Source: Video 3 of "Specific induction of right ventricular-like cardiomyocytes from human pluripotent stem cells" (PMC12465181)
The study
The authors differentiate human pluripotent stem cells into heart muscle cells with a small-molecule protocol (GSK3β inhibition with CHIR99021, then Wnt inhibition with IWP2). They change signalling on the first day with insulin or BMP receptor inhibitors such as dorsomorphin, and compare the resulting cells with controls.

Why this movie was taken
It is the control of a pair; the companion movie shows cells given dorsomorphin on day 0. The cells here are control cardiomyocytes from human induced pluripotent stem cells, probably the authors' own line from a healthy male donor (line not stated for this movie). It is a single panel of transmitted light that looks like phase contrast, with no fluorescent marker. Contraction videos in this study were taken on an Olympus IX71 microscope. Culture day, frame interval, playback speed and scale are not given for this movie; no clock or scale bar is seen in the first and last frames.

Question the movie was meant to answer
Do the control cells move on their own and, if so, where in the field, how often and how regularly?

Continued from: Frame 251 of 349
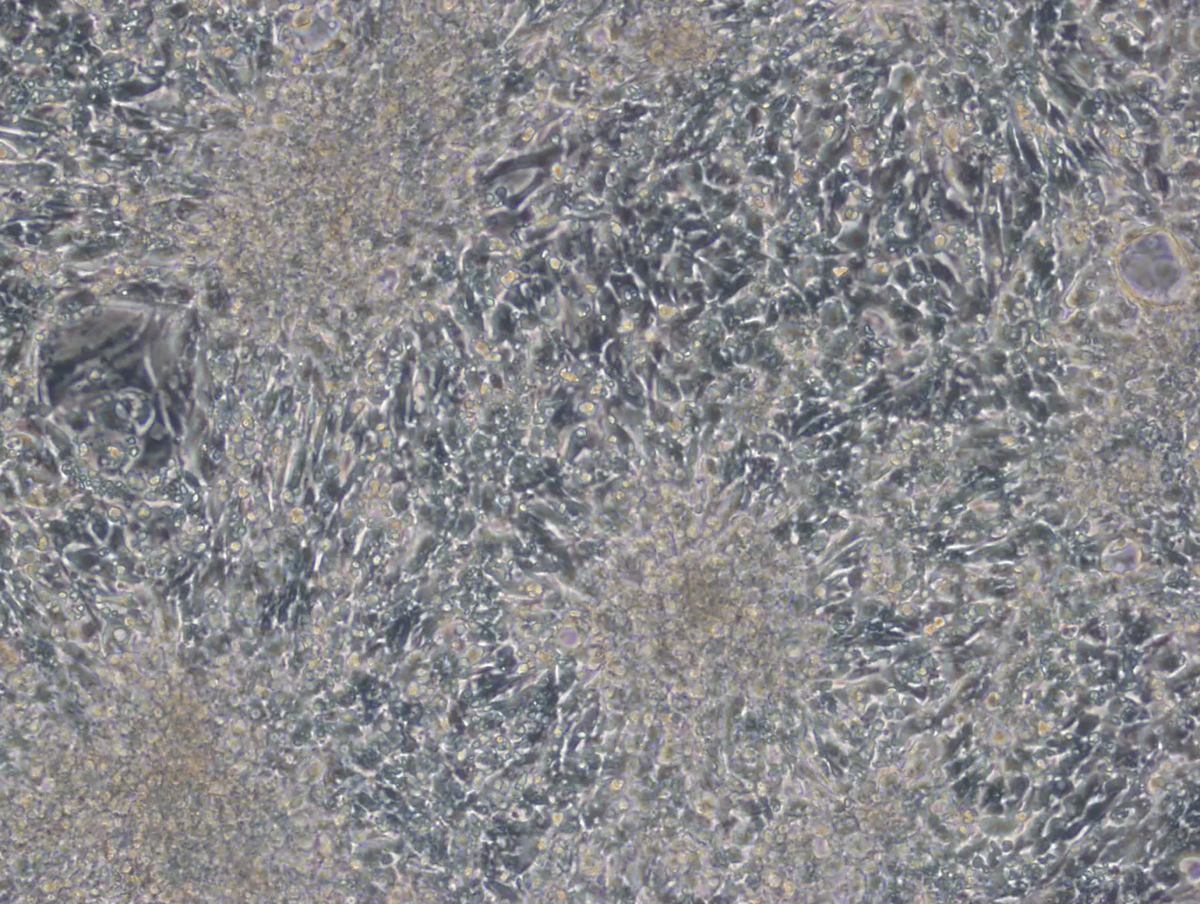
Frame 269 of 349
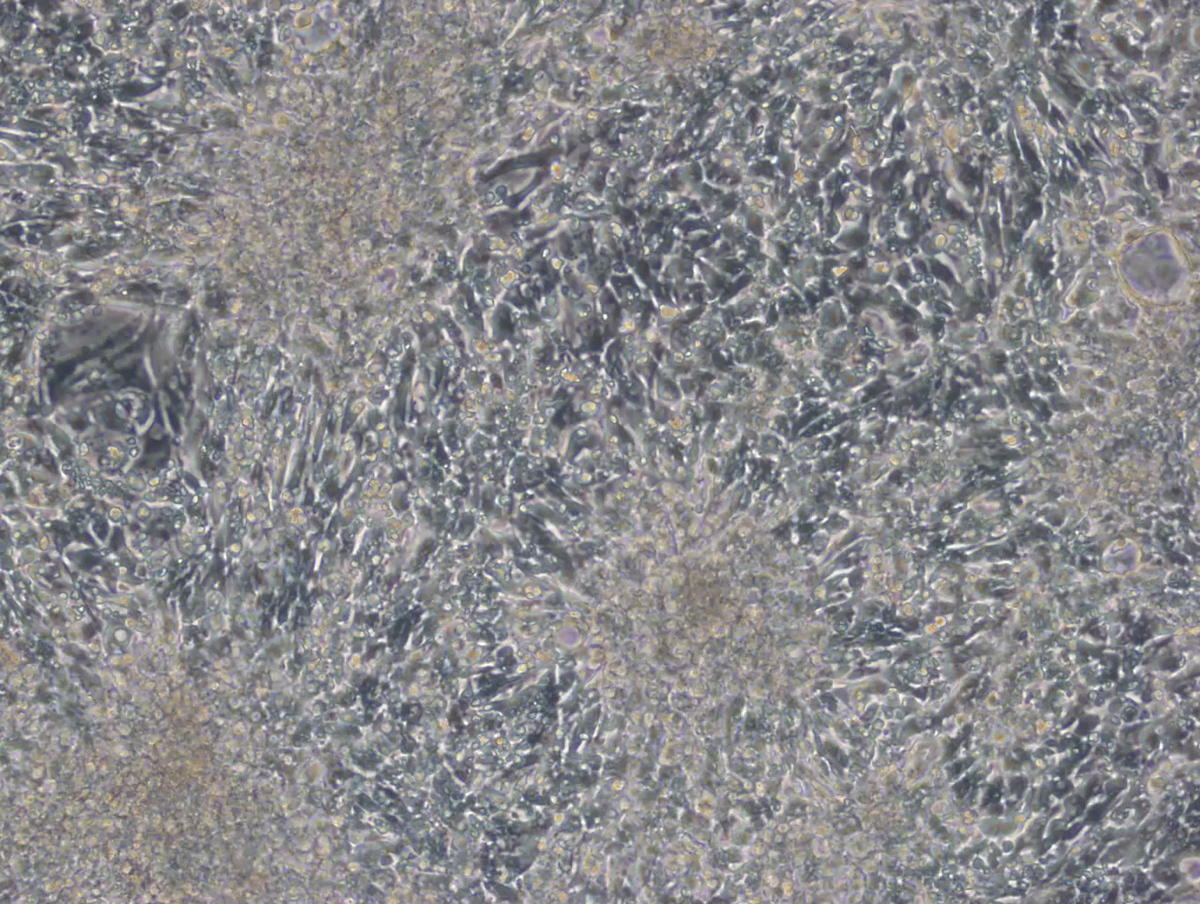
The sheet holds the late stage of the beat to frame 257 and is relaxing by frame 258. The sparse patch gives up about half of its stretch, and the cells at the edge of the lower-left mound swing inward past their resting position, as in earlier relaxations. The picture then does not change through frame 269. This is about twice the usual time between new images, so an image was probably repeated, and the pause should not be read as cells stalled halfway through relaxation.

During this phase the cells in the tracts have probably cleared most of their calcium, while those in the mounds still carry some force and draw the boundary tissue in. Because the layer is attached and continuous, each region's relaxation depends on its neighbours' tension as well as its own calcium. The change belongs to an ordinary beat; nothing separate happens in the patch at frame 269.

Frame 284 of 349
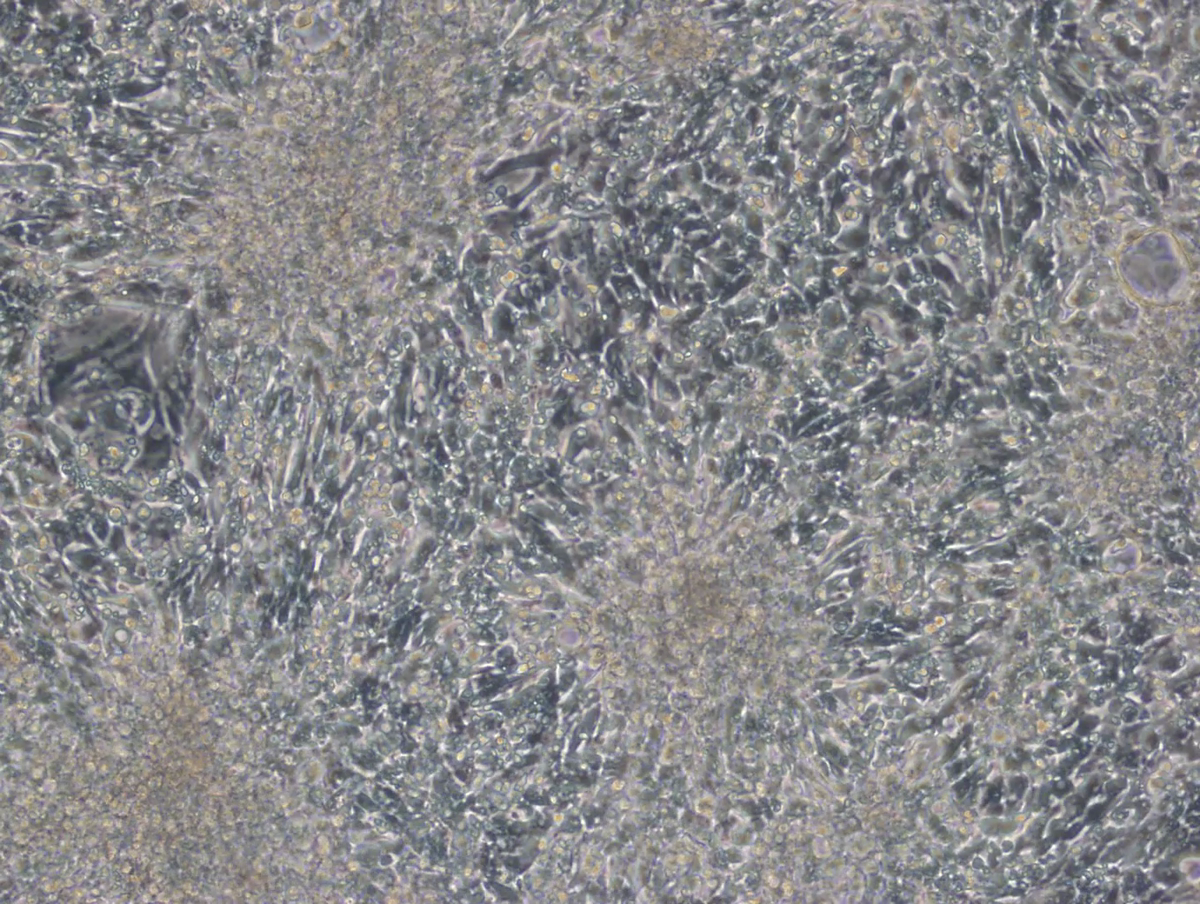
The sheet is nearly at rest at frame 272 and contracts again at frame 277. At 272 the edge of the lower-left mound has moved outward only slightly, perhaps the very start of the beat. By 277 the mound-edge cells and the tracts have shifted clearly, and the sparse patch is pulled toward the upper-left mound by about a sixth of a cell width. At frame 283 the tracts have recoiled, the lower-left edge has swung inward, and the upper-left mound still keeps the patch stretched.

The tissue is therefore not settling but beating. If the slight movement at 272 is the onset, the gap from the last onset is 27 frames; measured to the clear contraction at 277 it is 32. The sparse sampling thus explains the apparently longer interval without any change in pacemaker pace. The crisp, sharp-cornered patch is the stretched state in contraction, not the resting one.

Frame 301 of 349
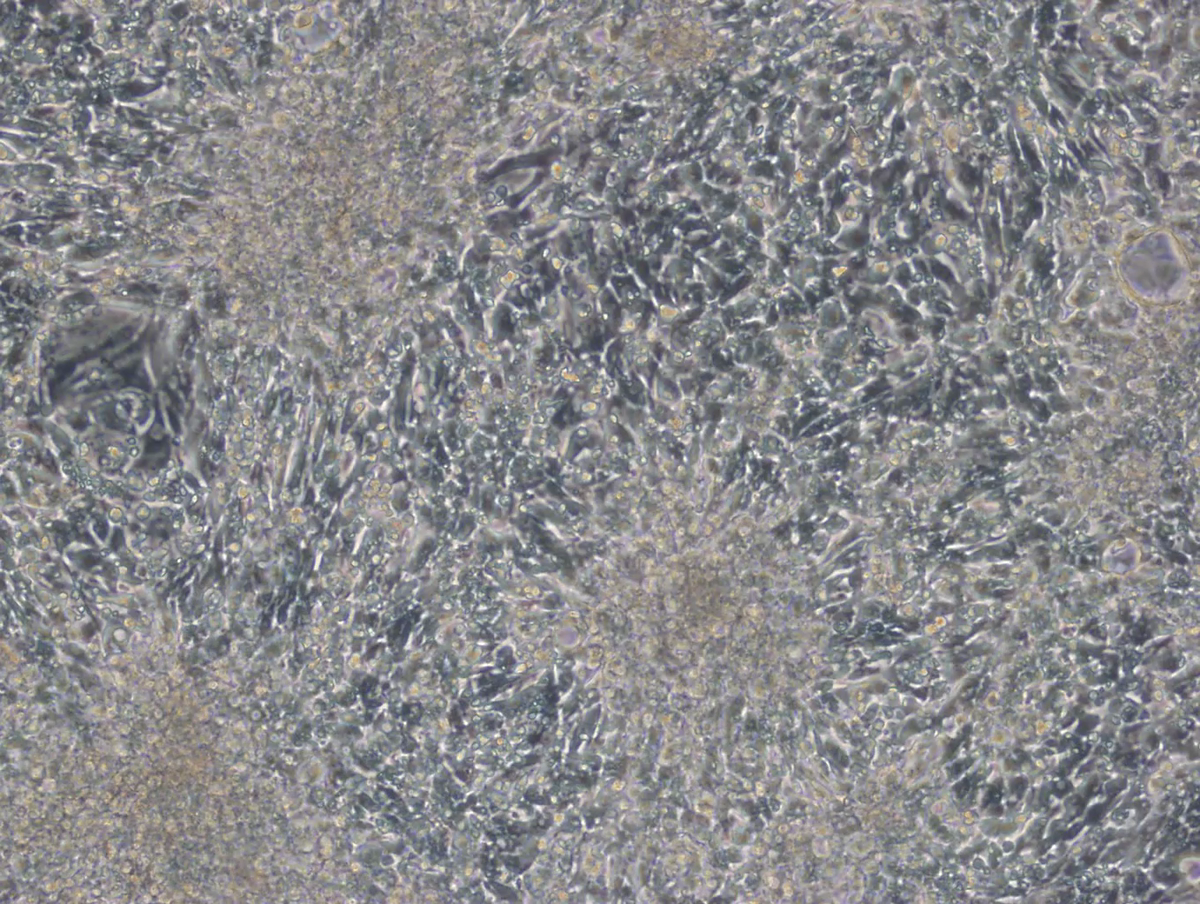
The sheet relaxes by frame 290 and stays at rest to frame 301, the pause between two beats. Until frame 289 the sparse patch is still stretched toward the upper-left mound and the edge of the lower-left mound is still drawn inward; both then return to their resting positions. Through frames 290 to 301 the patch, tracts and mounds hold still to within a few hundredths of a cell width.

The quiet is thus diastole in a beating culture, not lack of activity. During it the leading cells would be depolarising slowly toward threshold while the others wait with low calcium and relaxed sarcomeres; neither can be seen here. The cells return to the same places after each twitch, which fits firm adhesion and an elastic balance between matrix and resting tension. A new beat would be due soon if the rhythm of about 27 frames holds.

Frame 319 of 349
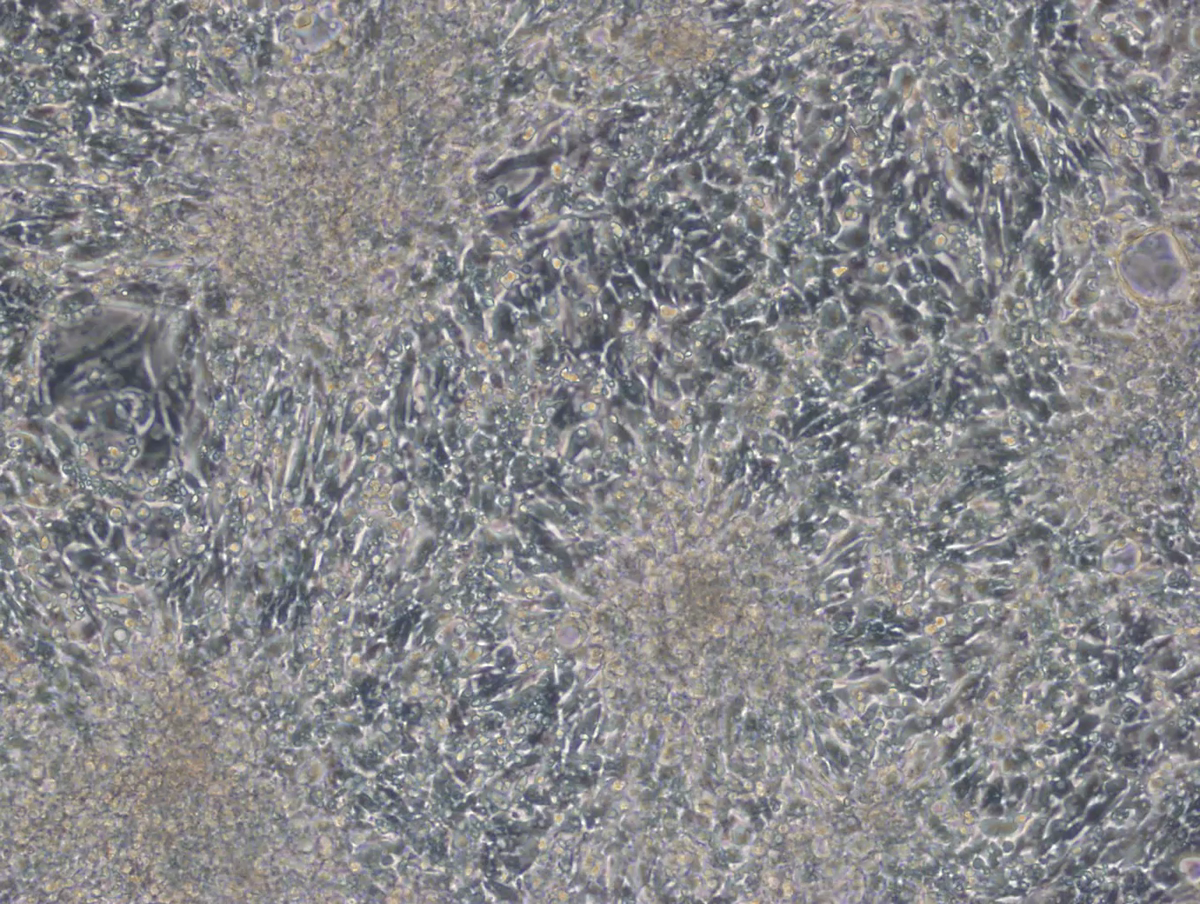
The sheet contracts at frame 303, on time for the established rhythm, and is nearly at rest again by frame 315. At 303 the tracts and the edge of the lower-left mound move by about a sixth of a cell width and the sparse patch is pulled toward the upper-left mound. At frame 309 the tracts have recoiled while the upper-left and central mounds draw inward and the patch is at full stretch. By 315 the patch has almost fully returned, and frame 319 is quiet.

This beat matches those near frames 59 and 194 in size, direction and order. Such reproducibility over many cycles argues for one stable source of excitation and a fixed pattern of muscle and passive tissue. The tracts shorten first and the mounds later, so part of the force is probably spent stretching neighbouring regions, which helps explain why the visible movement stays small.

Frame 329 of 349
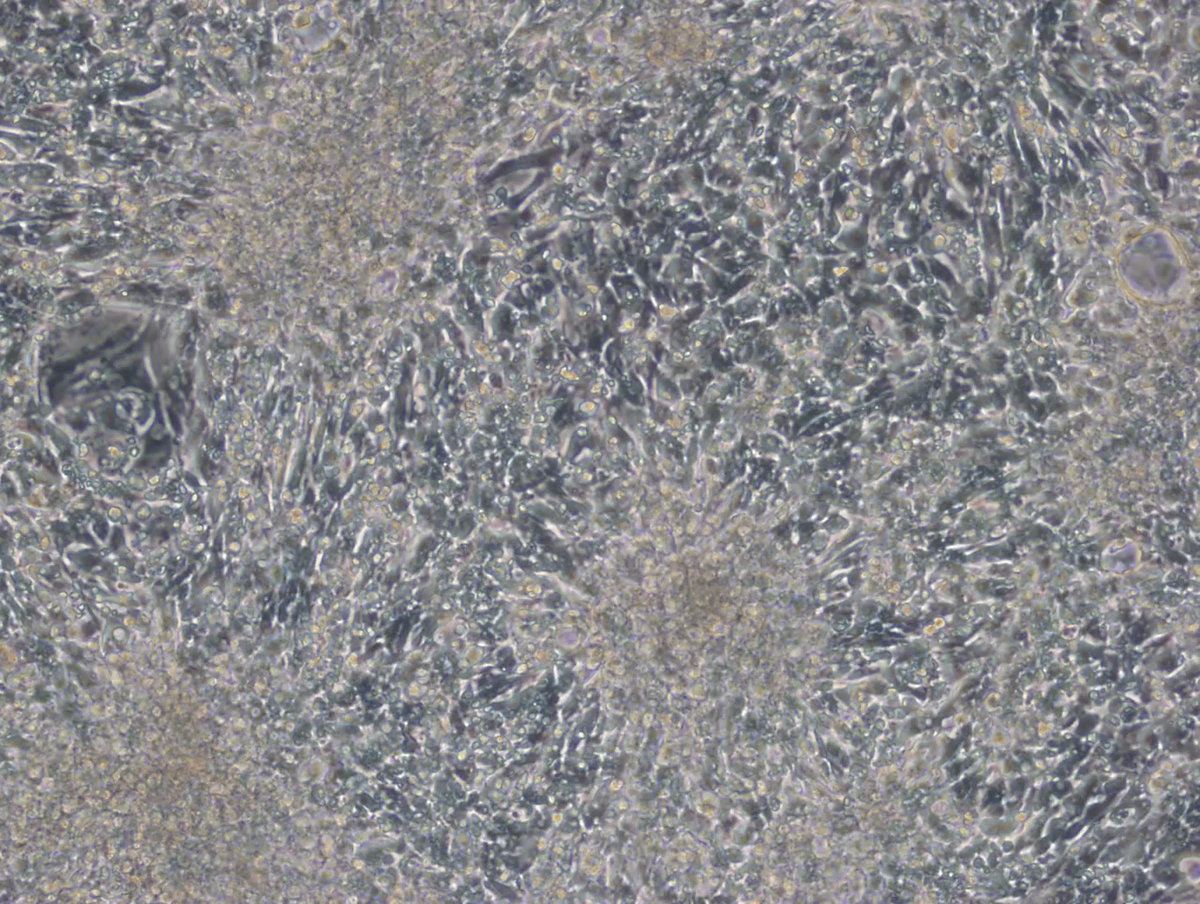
The sheet is still to frame 327 and then contracts at frame 328, 25 frames after the last onset. The edge of the lower-left mound moves outward by about a fifth of a cell width and the tract beyond the upper-left mound shortens by nearly as much, making this one of the largest excursions seen. The sparse patch is only about half stretched, and the upper-left mound has hardly drawn in, so the frame shows the first stage of the beat, with the tracts shortening before the mounds.

Cardiomyocytes in the aligned tissue have probably just been excited and are pulling on the mounds at either end, which are stretched for the moment. The beat resembles those caught at frames 85 and 219. The excursions show no loss of strength across the movie once differences in the moment of sampling are allowed for, so the cells neither tire nor drop beats over this period.

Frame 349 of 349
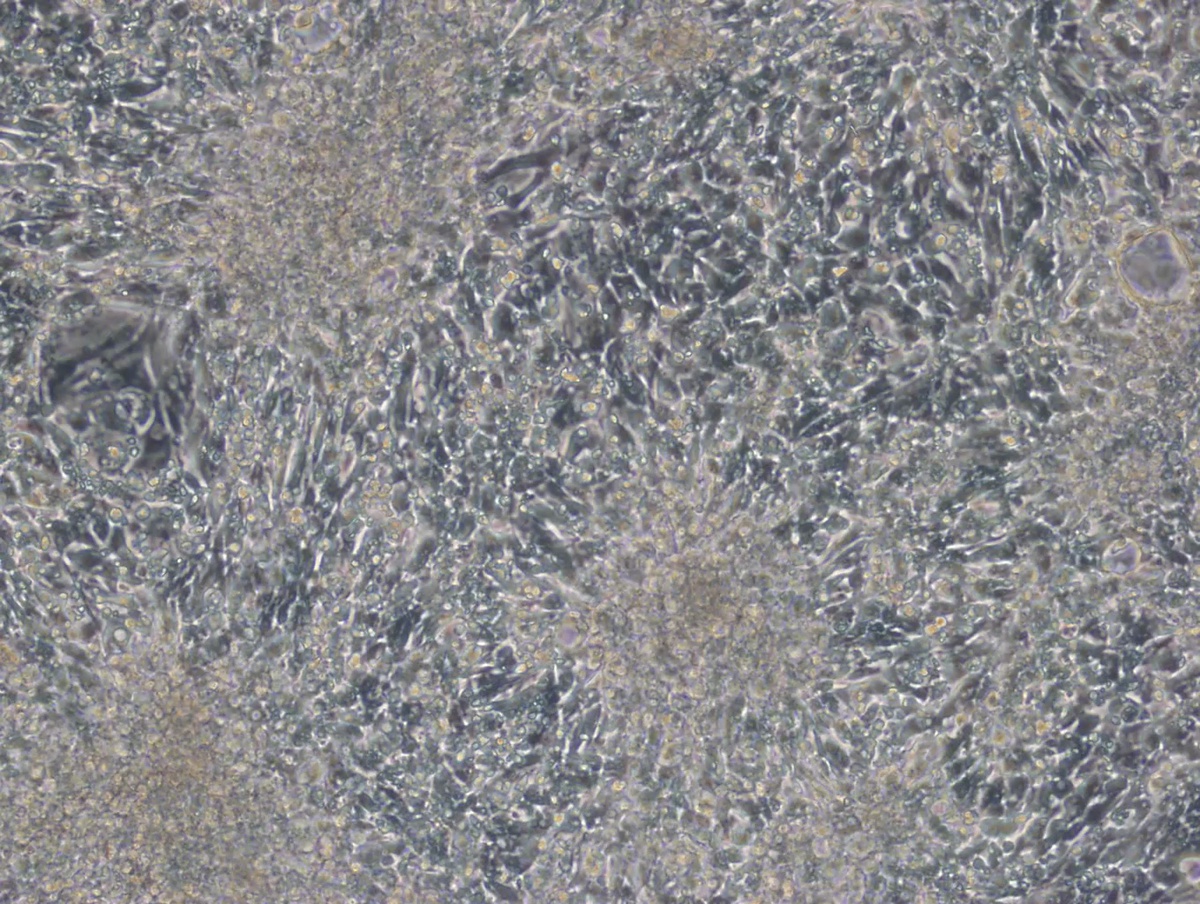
The sheet completes its last beat and ends the movie at rest. At frame 335 the tracts are back near rest while the upper-left mound draws inward and the flattened cells of the sparse patch are at full stretch. By frame 341 most tension is gone, and from frame 347 the layer is still.

Over the whole movie the control cells beat spontaneously about thirteen times, including the contraction already under way at the start, close to every 27 frames and without a missed beat. Each beat begins almost together across the field, as coupled cells would, and then unfolds in two stages: the tissue between mounds shortens first and stretches at least the lower-left mound, and the mounds then pull inward as the tracts relax. The sparse patch is probably passive and is stretched by the upper-left mound beside it. The absolute rate, the pacemaker site and the calcium and voltage behind the beats are not visible.

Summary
The control sheet beats spontaneously and regularly, about every 27 frames. The first contraction is already under way when the movie opens; new ones show at about frames 34, 59, 85, 110, 136, 168, 194, 219, 245, 272–277, 303 and 328, roughly 13 in all. Each has two stages. First the tissue between the mounds shortens and the lower-left mound is stretched, its edge moving outward by up to about a fifth of a cell width. Then, as the tracts recoil, the mounds draw inward, and the sparse patch is stretched most toward the upper-left mound. The sheet then rests for about two-fifths of the cycle and returns to the same positions.

In such cells generally, pacemaker depolarisation triggers calcium release, sarcomeres shorten, and calcium removal allows recoil. Locally opposed movements, unchanged sharpness and repetition rule out drift or focus as the main cause. The picture renews only about every six frames, so apparent holds are partly repeated images.

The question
Answered, except for the rate in beats per minute. Yes, the cells move on their own, over most of the field, with the largest excursions at the lower-left mound's edge and in the tracts. Distant regions start almost together, so a pacemaker site cannot be found at this image rate. The beat is regular: one period of about 27 frames accounts for roughly 90% of the movement, and gaps of 25–26 or 32 frames between onsets come from coarse sampling. Playback speed is unknown, and much faster beating could in principle be aliased. In the companion movie with dorsomorphin on day 0, contractions come about 103 frames apart and are held for about 60. If both were recorded and replayed alike, the control beats nearly four times as often, with shorter contractions.

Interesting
1. The tracts shorten first and the mounds later. Thicker tissue may hold force longer, the cells may differ in action potential duration, or relaxing tracts may simply yield to the mounds. In another human iPSC-derived sheet, mechanical order did not necessarily follow electrical order [PMC7511828]. Confidence in the order is high, in the cause low. High-speed motion mapping with simultaneous voltage and calcium imaging, then troponin T staining, would separate these.

2. In images caught at the start of a beat (near frames 136 and 245), separate regions have covered a similar fraction of their path. This favours electrical coupling over passive pulling from one site. Confidence is moderate, because conduction faster than the image interval is invisible. Calcium imaging with and without a gap-junction blocker would test it.

3. The sparse patch is stretched in each beat and shows no clear shortening of its own. It probably consists of non-muscle cells acting as a passive link. Confidence is moderate. Staining for troponin T and a fibroblast marker in the same field would decide.

